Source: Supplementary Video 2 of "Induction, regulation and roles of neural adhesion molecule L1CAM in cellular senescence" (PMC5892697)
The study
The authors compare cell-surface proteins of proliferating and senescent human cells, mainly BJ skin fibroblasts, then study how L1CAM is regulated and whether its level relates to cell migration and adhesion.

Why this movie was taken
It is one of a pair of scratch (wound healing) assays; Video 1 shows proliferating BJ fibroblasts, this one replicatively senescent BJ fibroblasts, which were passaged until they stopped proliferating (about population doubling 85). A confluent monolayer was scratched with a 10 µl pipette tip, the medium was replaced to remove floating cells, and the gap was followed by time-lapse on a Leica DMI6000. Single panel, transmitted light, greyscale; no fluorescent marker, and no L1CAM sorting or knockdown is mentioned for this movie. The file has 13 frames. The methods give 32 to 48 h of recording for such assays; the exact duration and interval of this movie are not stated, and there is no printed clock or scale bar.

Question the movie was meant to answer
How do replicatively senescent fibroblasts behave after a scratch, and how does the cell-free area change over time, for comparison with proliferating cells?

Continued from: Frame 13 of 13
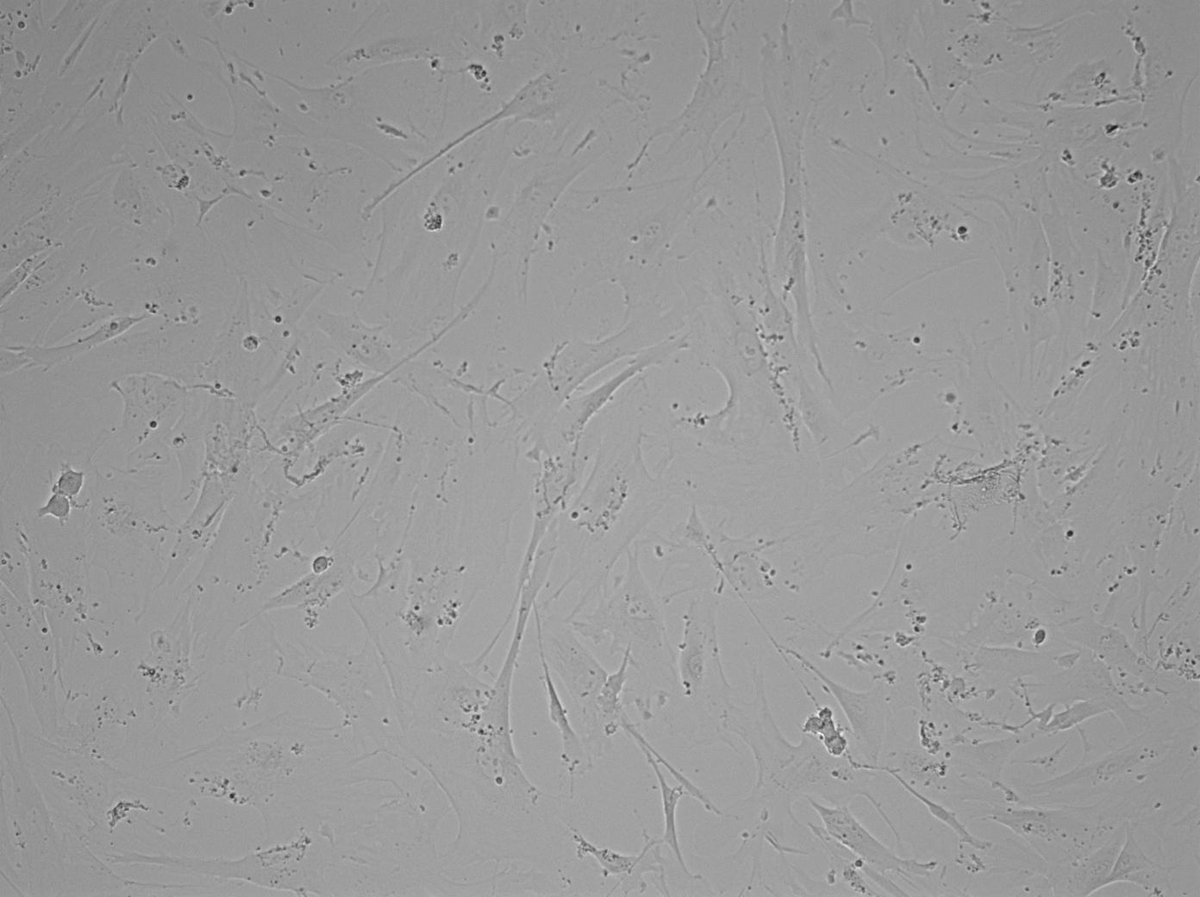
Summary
Replicatively senescent fibroblasts fill this wound mainly by spreading and crawling individually. Probably, actin pushes thin lamellae onto bare substrate, adhesions hold them, and contractility pulls the rear forward, often leaving long tails. Times are frame numbers because the interval is not stated.

In frame 1 the gap spans about 44% of the field and has no clear lamellipodia. Edge cells spread inward on both sides by frame 2, and left-margin cells polarise and advance by frame 4, with the right margin somewhat behind. By frame 6 both sides send separate cells inward, and by frame 8 these meet in a loose mid-gap bridge, leaving upper and lower bare patches. Through frames 10 to 12 these patches shrink as cells overlap, turn and flatten. In frame 13 the space is almost entirely covered by a loose, still-moving population. From frame 10 several spread cells round up on tethers and then seem to spread again, while a few others bleb or fragment. One adjoining pair in frame 13 may be a division.

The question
The movie partly answers it. It clearly shows that senescent fibroblasts remain motile and can almost fill a scratch. The cell-free area starts to fall at once: the open strip covers about 44% of the field in frame 1, 34% in frame 2, 26% in frame 4, 15% in frame 5 and 7% in frame 6. Most closure is therefore done before the bridge is established in frame 8. Residual patches change little through frame 10 (about 5 to 6%), then nearly disappear by frame 13 (about 1%). Very thin lamellae and debris make these areas approximate, and low contrast in frame 1 may exaggerate the first step. In Video 1, narrower, more densely packed proliferating cells keep one continuous bare strip, with more even fronts, until about frame 25 of 49 and cover it by about frame 37. The scattered invasion seen here therefore differs in style. Without the frame intervals no speed can be given and faster or slower closure cannot be judged. The movie does not test L1CAM's role.

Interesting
First, cells in the gap lie along the wound more often than across it (frames 8 to 13), though the bias is modest and lower-gap cells are oblique in frames 11 and 12. Contact guidance by scratch tracks or matrix remnants, which run the same way in frame 1, could explain this. I am fairly sure of the bias, unsure of the cause. Compare orientation in scratched gaps and insert-made gaps, with fibronectin staining.

Second, cells continue to cross and rearrange after meeting (frames 8 to 13), perhaps reflecting weak contact inhibition of locomotion. Moderate confidence. Track membrane-labelled cells through collisions at short intervals, alongside proliferating cells.

Third, at four sites a smooth rounded cell is seen for one frame, and a spread cell lies there in the next (frames 10 to 13); in frame 13 two even, compact bodies replace a flat, nucleated cell. Residual cycling cells could explain this, since senescent cultures are often mixed (PMC6833332), but interphase cells that partly lose adhesion also round with retraction fibres (PMC10165398). Blebbed clumps suggest that other cells die. Image a nuclear label and a live caspase reporter at short intervals, then stain for EdU and senescence-associated β-galactosidase.

